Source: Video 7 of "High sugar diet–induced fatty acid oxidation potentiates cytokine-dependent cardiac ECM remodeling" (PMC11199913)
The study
The authors rear adult Drosophila on a normal diet (0.15 M sucrose) or a high-sugar diet (1 M sucrose), examine the heart tube and the extracellular matrix around it, and test what genes acting in the neighbouring pericardial cells do.

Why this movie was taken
It is part of a set comparing heartbeats across diets and genotypes. This fly is on the high-sugar diet and carries dot-Gal4 (a driver specific to pericardial cells) and tub-Gal80ts, with no UAS transgene, so no gene is knocked down or knocked out. Companion movies show the same genotype on normal diet, and high-sugar flies with the gene whd knocked down or knocked out in pericardial cells. The preparation is a semi-intact adult female; pericardial cells and fat next to the heart were removed to expose it. Single bright-field view of the second heart chamber, with no fluorescent marker, 20x water-immersion lens. Captured at 100 frames per second for 10 s, stated playback 100 frames per second; the file has 300 frames, about 143 distinct, so the spacing of its frames is uncertain. No clock or scale bar is visible.

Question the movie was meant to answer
How do the heart tube walls move over time in a fly of this genotype on this diet, and how regular is the beat?

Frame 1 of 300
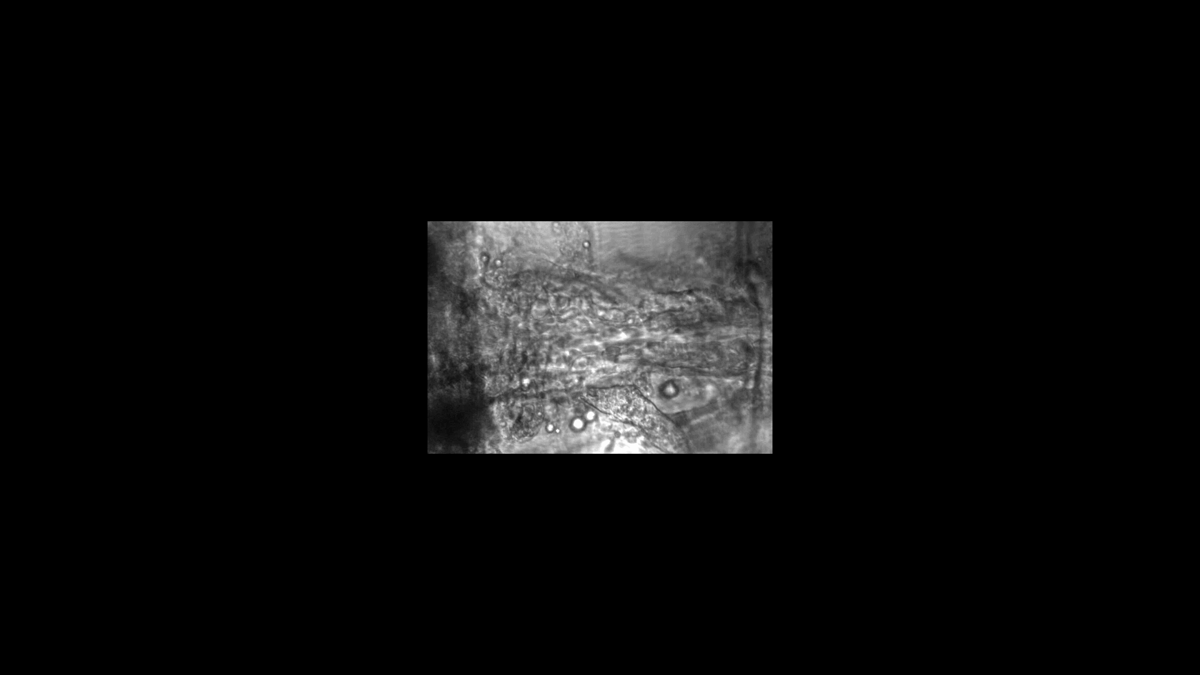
The adult fly heart is a contractile tube along the dorsal midline, walled by paired cardiomyocytes whose roughly circumferential myofibrils narrow the lumen when they shorten. The beat is myogenic: calcium enters the cells and leaves its stores to drive systole, then its removal and potassium currents allow relaxation. Elastic recoil, the surrounding collagen-rich matrix and the alary muscles help the tube reopen. Pericardial cells, nephrocytes that filter hemolymph and secrete proteins, normally flank it. In other studies, chronic high sugar promotes arrhythmia and matrix build-up. This fly carries the pericardial driver without a transgene, so it should show the sugar-fed rhythm with whd, the fly's mitochondrial carnitine palmitoyltransferase gene, left intact.

Here the exposed heart runs lengthwise through the field, its borders resolved best in the right half as thin dark edges around a band of tissue. Lengthwise streaks over it are probably the ventral longitudinal muscle layer and matrix. The granular wedge and the pale rounded body beside the tube are probably leftover fat or pericardial tissue, and the bright spheres probably lipid droplets freed by dissection. One still cannot separate systole from diastole, nor show whether the heart is beating regularly; that needs repeated wall excursions.

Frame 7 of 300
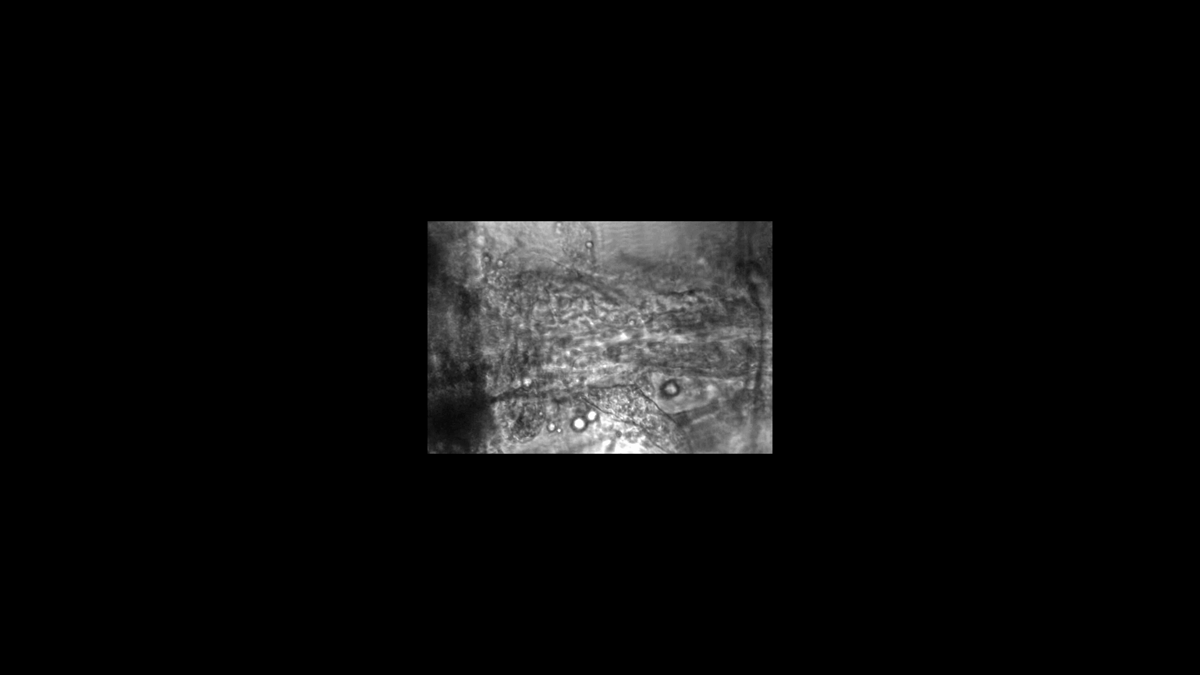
The heart muscle probably begins, or is caught partway through, a contraction here. After several almost unchanging frames, the tissue moves abruptly at the last one. The matrix and muscle over the poorly resolved half of the heart slip slightly along its axis toward the better-resolved half, and many small rounded profiles lose their sharp outlines, so the tissue has also moved in depth. Nearby droplets shift the same way by unequal amounts, while the tube borders at the well-resolved end barely move. That uneven displacement suggests tissue being pulled and deformed more than the whole preparation drifting.

The likely source is calcium-triggered shortening of the cardiomyocytes, transmitted through the attached ventral muscle and matrix, but relaxation or a tug from neighbouring muscle could look similar. The borders show no clear narrowing, so the phase remains unassigned. The preceding frames differ from one another only faintly, but they do differ, so the stillness is probably a real pause of the tissue. It began before the movie did, so its length cannot be given.

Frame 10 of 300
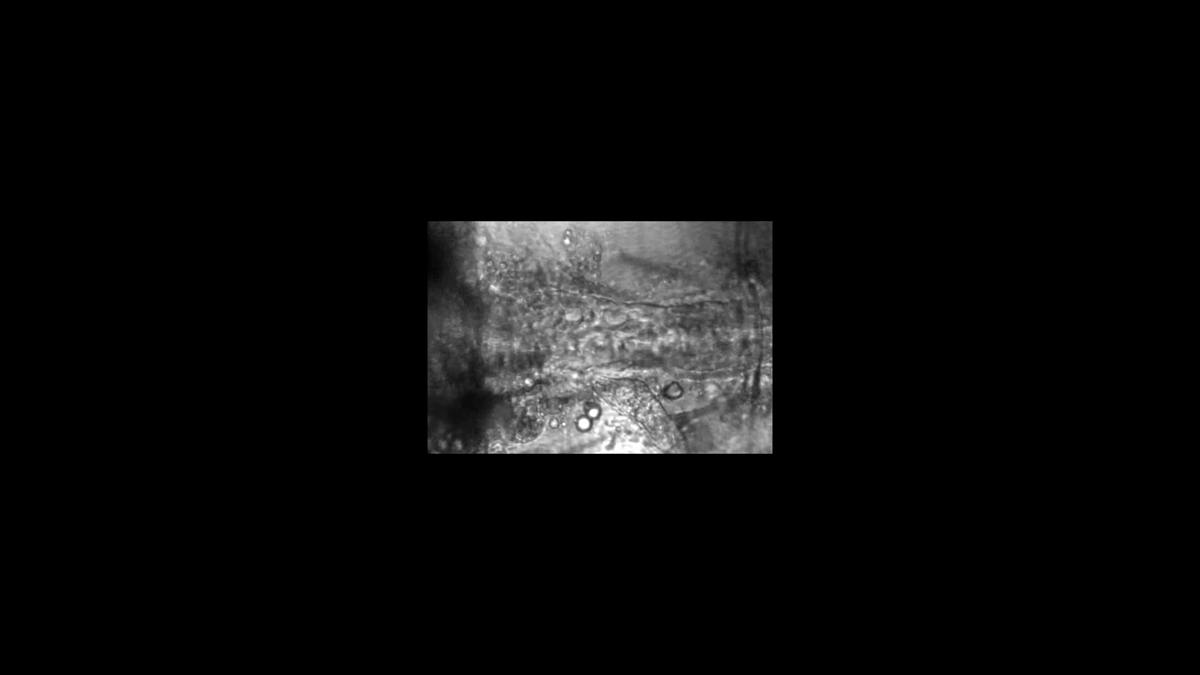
The cardiomyocytes are most likely in systole, and this interval supports contraction over relaxation as the source of the earlier slip. One heart border, previously blurred and broken, moves toward the midline and becomes a nearly continuous, sharp line. On the opposite side, the edge of the granular wedge shifts toward the tube. Tissue on both flanks is therefore drawn inward, as expected if circumferential myofibrils are shortening and pulling on attached matrix and neighbouring tissue. The change builds over successive frames rather than in one jump.

The ventral streaks lose their long, straight pattern and rounded profiles appear among them, probably because the wall is also moving in depth and bringing other layers into focus. That focus change could exaggerate the border's displacement, and the opposite wall at the better-resolved end shows no clear inward movement, so the fractional shortening cannot be judged. One inward movement does not yet reveal rhythm; reopening must follow.

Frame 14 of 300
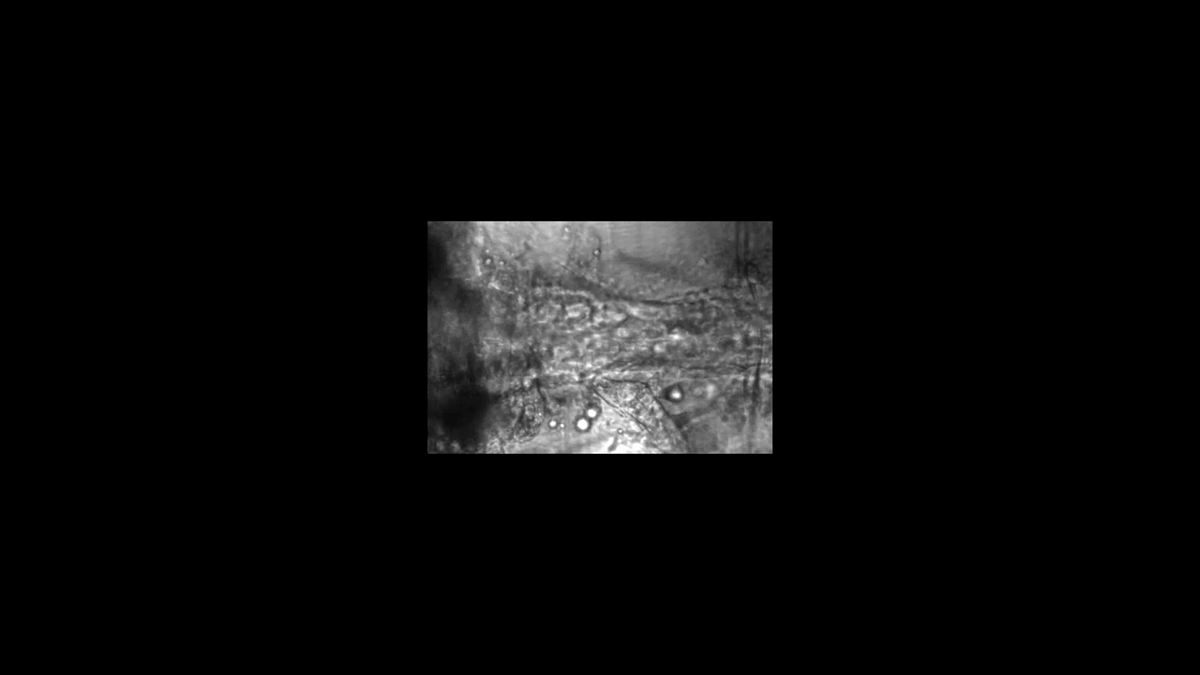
The cardiomyocytes reach the height of their first contraction, partly let go, and then start pulling again before the tube returns to rest. At first the flanking droplets and the wedge are held at their greatest displacement. One frame later the droplets beside the wedge slip most of the way back along the heart, the inward-drawn border retreats and breaks up, and the midline tissue loses its rounded profiles. In the last frame those droplets move forward again and the border re-forms as a thick, dark line, so the give lasts only a frame or two.

Droplets on both flanks reverse together, which fits a brief fall and renewal of cardiomyocyte force better than local recoil of matrix alone. Incomplete repolarisation or lingering calcium could allow such early re-excitation, but nothing here reports voltage or calcium, and a tug from ventral longitudinal or alary muscles could contribute. Movement in depth blurs the edges, so wall separation cannot be measured. One contraction with a dip in it does not yet say how regular the beat is.

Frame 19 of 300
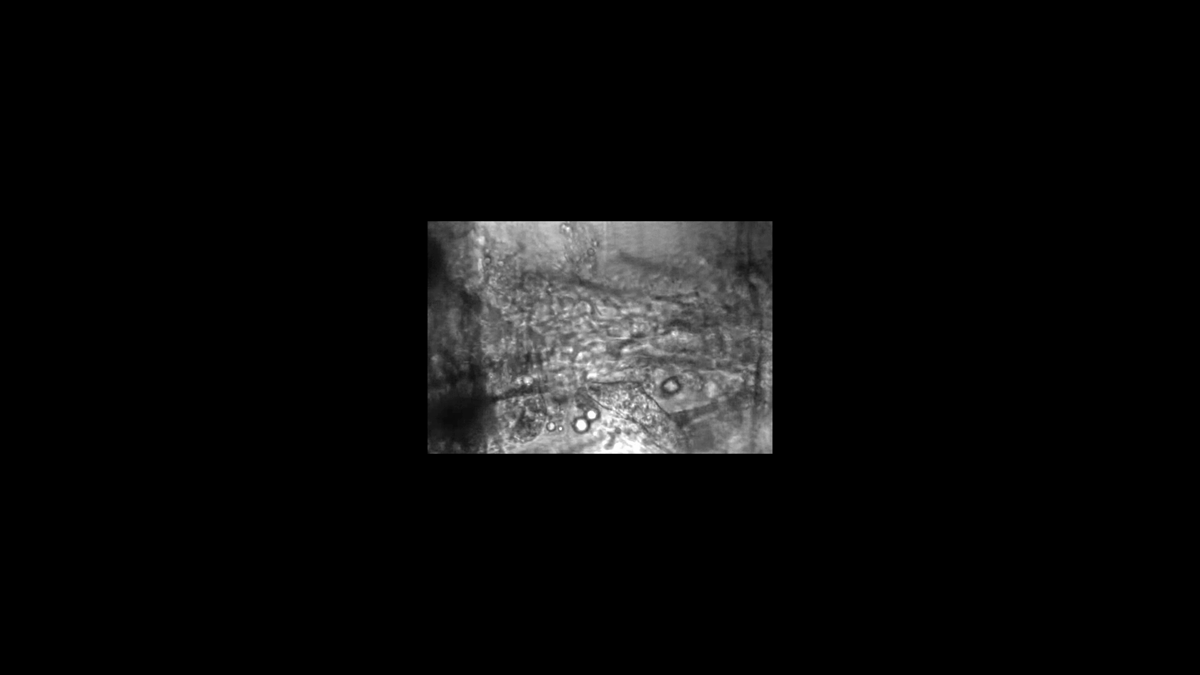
The heart muscle holds its renewed contraction for about four frames and then relaxes abruptly. First, the border that gave way in the last interval is a continuous line again and stays drawn in, while droplets beside the wedge creep a little farther along the heart. The earlier retreat was therefore a dip inside one long contraction, not the start of reopening.

Then, in the last step, the midline muscle and matrix rearrange at once into oblique and lengthwise streaks, the same border turns blurred and broken, and the droplets beside the wedge slip back along the heart. That return favours relaxation, with stretched matrix and attachments recoiling as the cardiomyocytes let go. The opposite wall and the droplet beside it move toward the midline at the same time. Because that droplet had been pushed outward as the contraction developed, its return is also recoil, and the tube probably rolls or shifts sideways as it beats. With one wall out of focus, full diastolic widening is not established, nor is a beat interval.

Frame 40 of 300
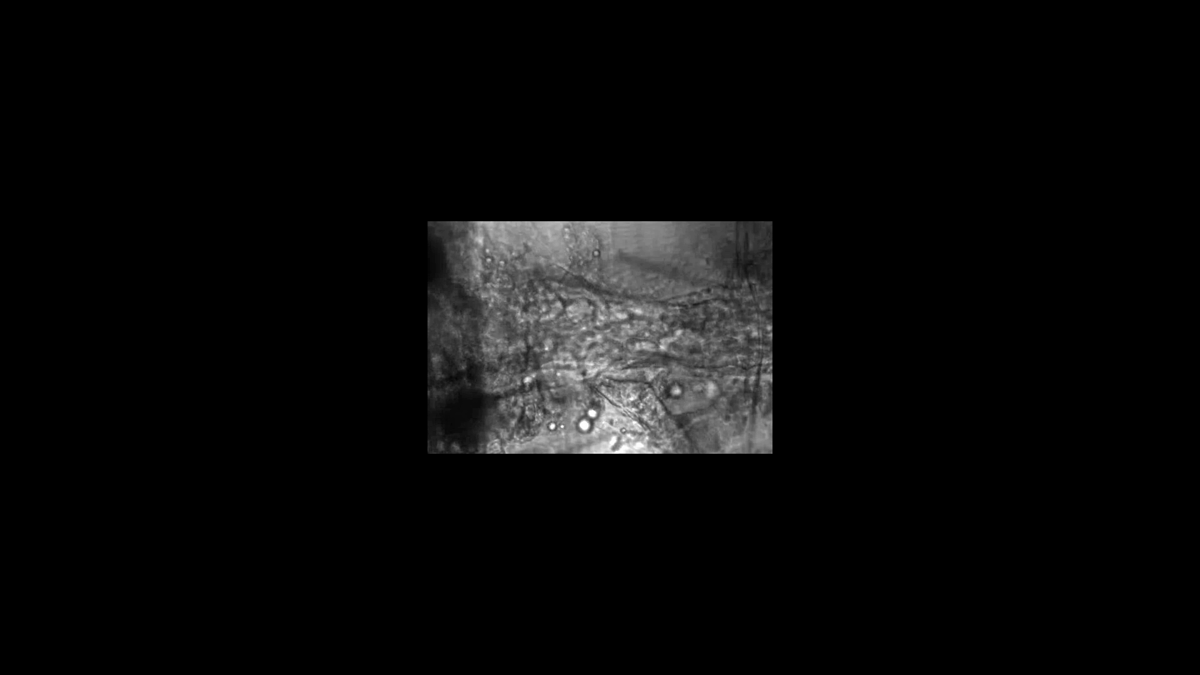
The heart muscle finishes relaxing, rests, and contracts again, so this completes the first full beat cycle. The abrupt change in the last note now reads as relaxation, because it settles, quickly then slowly, into a state that holds for about a dozen frames: midline muscle and matrix lie in long, straight streaks, fine crosswise bands (probably circumferential myofibrils) are clear, and one border stays blurred. Low calcium in the cardiomyocytes would allow this rest. It is not quite the rest of the opening frames, since both borders lie slightly closer to the midline, so the tube has probably reopened a little less.

The hold ends suddenly. The blurred border becomes a continuous dark line and moves toward the midline, while the wedge's near edge is drawn toward the tube and then along it. These movements repeat the earlier inward pull, supporting renewed systole. Finally the border gives back some ground as the midline tissue distorts, again suggesting late systole or uneven relaxation.

The opposite wall shows no matching inward excursion, so twisting or movement in depth still obscures the true narrowing. The two contractions start about 28 frames apart, but one interval cannot establish regularity.

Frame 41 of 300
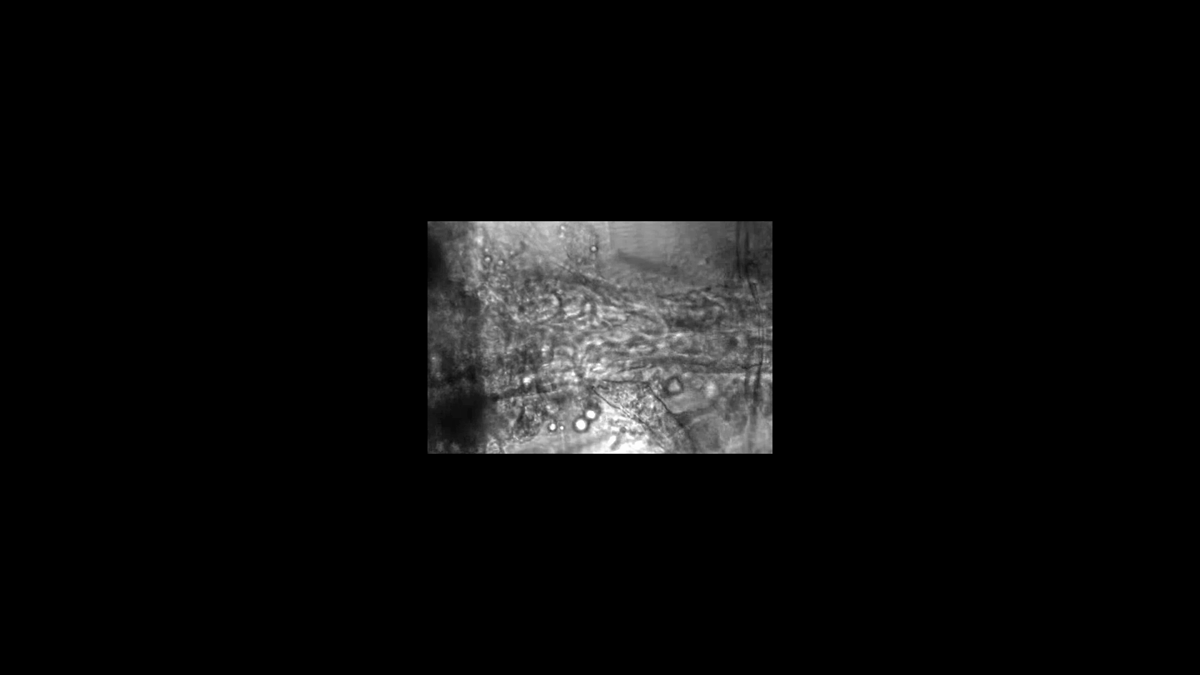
The cardiomyocytes are most likely relaxing, with the tube and its attachments springing back from the second contraction. In one step, the border drawn inward during systole moves outward and breaks into blurred segments, and a droplet beyond it moves outward too. The midline muscle and matrix lose much of their crumpled texture and lie in longer, lengthwise streaks. Droplets beside the wedge slip along the heart away from the better-resolved end, opposite to the first contraction's pull. Falling calcium would release the circumferential myofibrils, letting stretched matrix and alary muscles recoil.

This resembles the sudden rearrangement that preceded the earlier rest, strengthening its reading as relaxation. Again, though, the opposite wall and the droplet beside it move slightly toward the midline, so the tube probably rolls or shifts sideways as it relaxes. Any widening is therefore uneven and, with the focus change, hard to measure. Whether this state settles into another rest is still unknown, as is the beat's regularity.

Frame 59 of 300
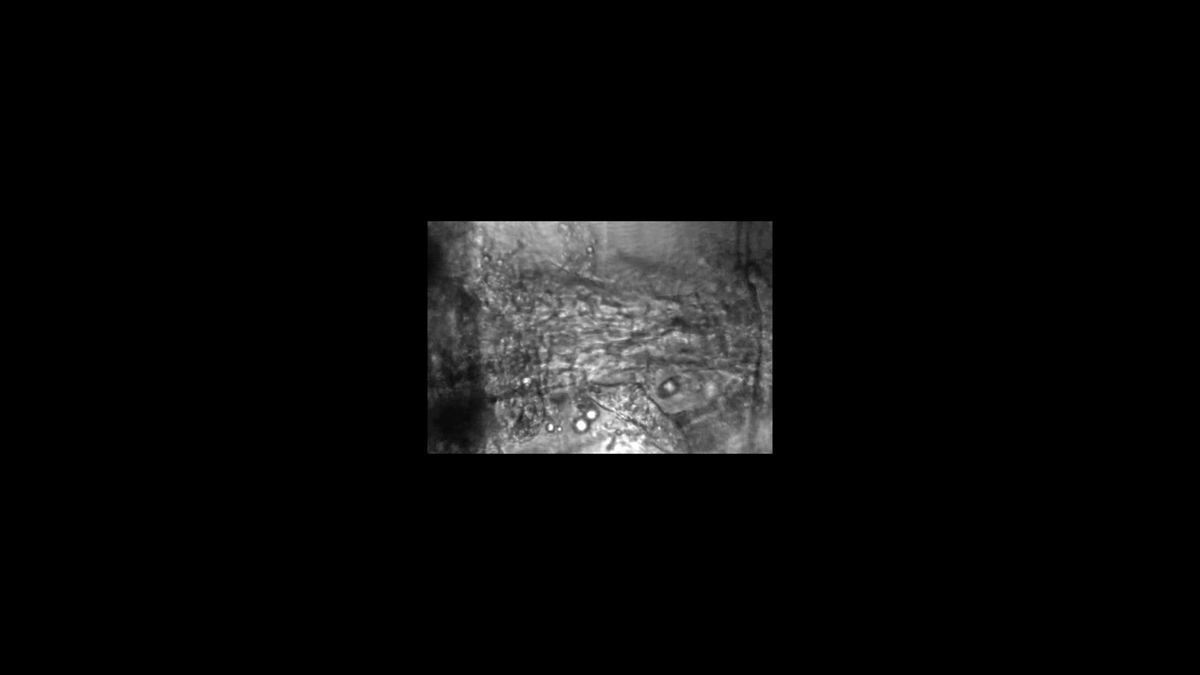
The cardiomyocytes complete a third contraction, after a rest that answers the last note's question: relaxation did settle. This rest differs from the one before. Both borders lie farther apart, and the midline muscle and matrix show the bright, wavy streaks of the opening frames, so the tube has returned to a slightly wider resting position, perhaps through a change in attached muscle or a fuller relaxation. Systole then builds. The blurred border sharpens into a continuous line and moves inward, the opposite wall becomes continuous and bows slightly toward the midline, and a droplet on one flank and the wedge on the other are drawn toward the tube. This convergence is the clearest sign so far of true narrowing, harder to explain by sideways rolling alone.

By the end, the borders blur, the droplet and wedge move back outward, and long streaks return, so the heart is probably relaxing again through recoil of matrix and attachments. The streaks are oblique and do not match the preceding rest, so relaxation may be incomplete. This contraction starts about 17 frames after the second, against about 28 frames between the first two, so the longer interval includes the long, dipped first contraction.

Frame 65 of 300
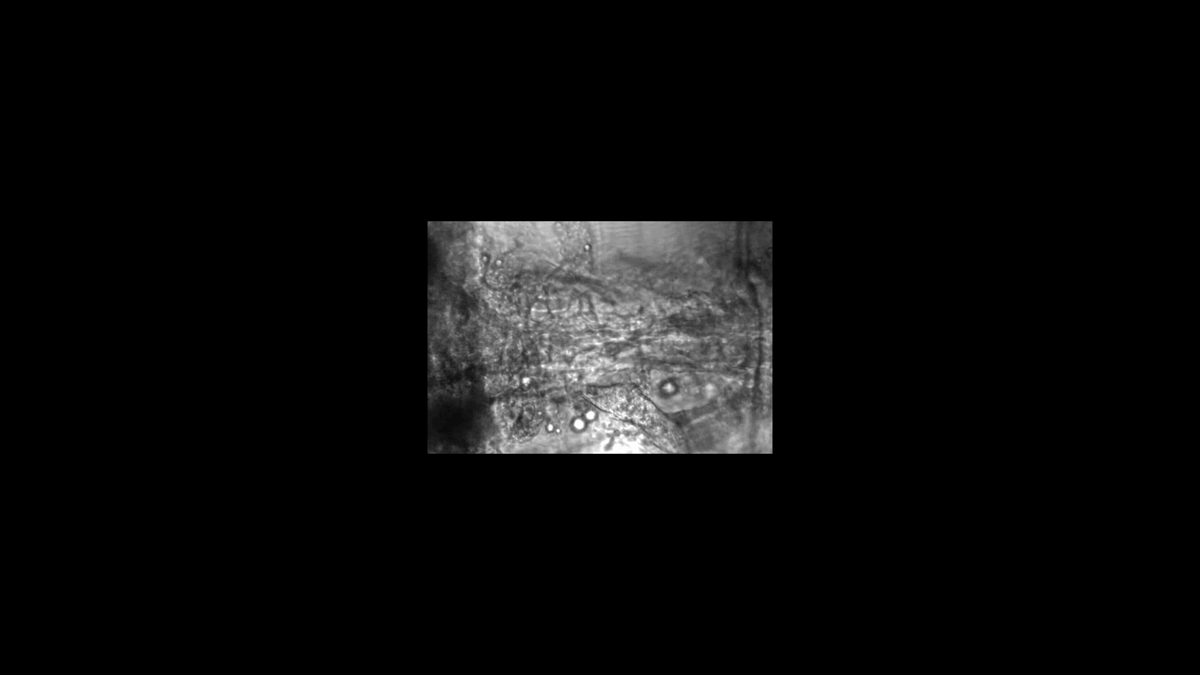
The heart muscle finishes relaxing after its third contraction and settles into rest, but in the narrower of its two resting positions. The recoil is mostly one large step, followed by smaller, fading ones. The oblique midline streaks straighten along the heart, the border beside the upper flank becomes ragged and lies slightly farther out, and a droplet beyond it moves outward. The wedge tip and nearby droplets slip away from the better-resolved end, as in the previous relaxation. Dark crosswise bands, probably circumferential myofibrils, come into clear view.

As calcium falls and the cardiomyocytes stop pulling, stretched matrix and attachments probably draw the tissue back. The opposite wall loses contrast and creeps slightly outward with the droplet beside it, so the tube goes on reopening a little after the fast step. The final state almost matches the rest after the first contraction, not the wider rest after the second. The obliqueness suspected to mark incomplete relaxation was thus a stage on the way to this position. Relaxation recurs, but its end point can differ between beats; resting tone, the pull of attached muscle or a shift in depth could each explain that.

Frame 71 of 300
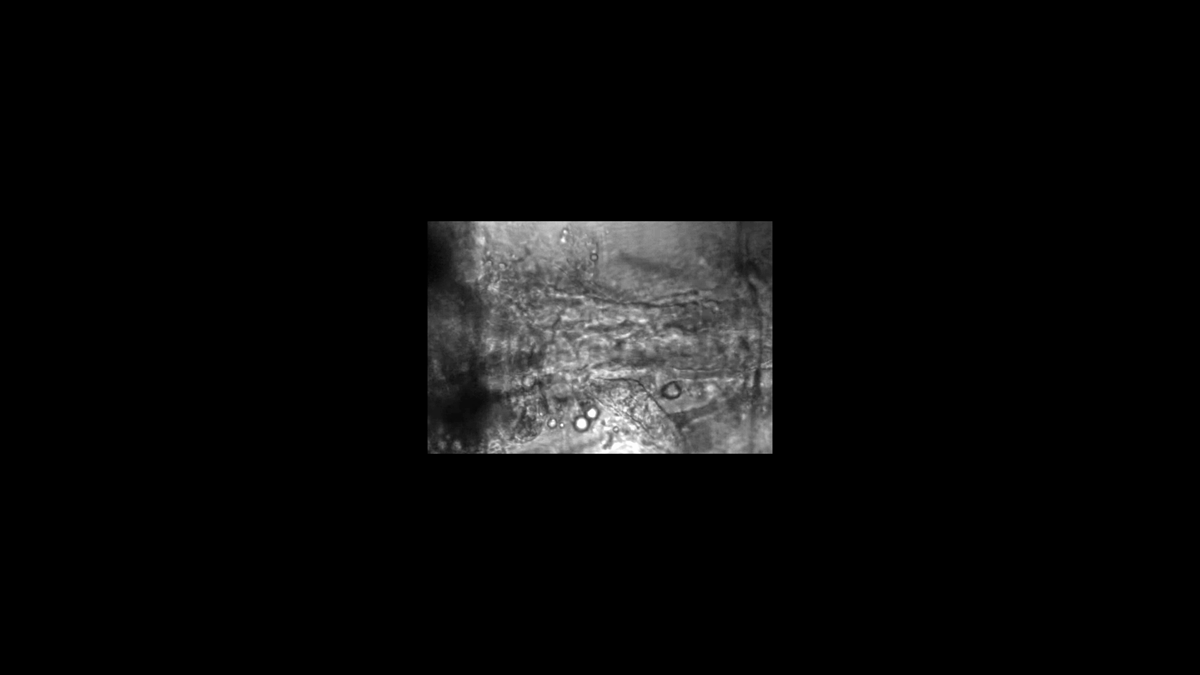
The cardiomyocytes leave rest and enter a fourth contraction, with calcium release probably driving the circumferential myofibrils to shorten. The resting state holds almost unchanged, then ends over three frames, gently at first. The ragged upper border moves toward the midline and becomes a continuous dark line, and a droplet beyond it is pulled inward and toward the better-resolved end. The wedge's near edge rises slightly toward the tube, and nearby droplets slip along the heart, reversing the last recoil. Attached matrix probably transmits this pull.

The opposite wall sharpens but barely moves, and the droplet in the pale body beside it shifts slightly outward, so the visible narrowing is lopsided and may include rolling. That droplet also changes to a dark ring, while crosswise bands and midline streaks disappear, so tissue is moving in depth as well. The contraction is still developing in the last frame. It begins about 17 frames after the third, nearly the same spacing as between the second and third, so the beat is regular over these two intervals; the first interval remains the longer exception.

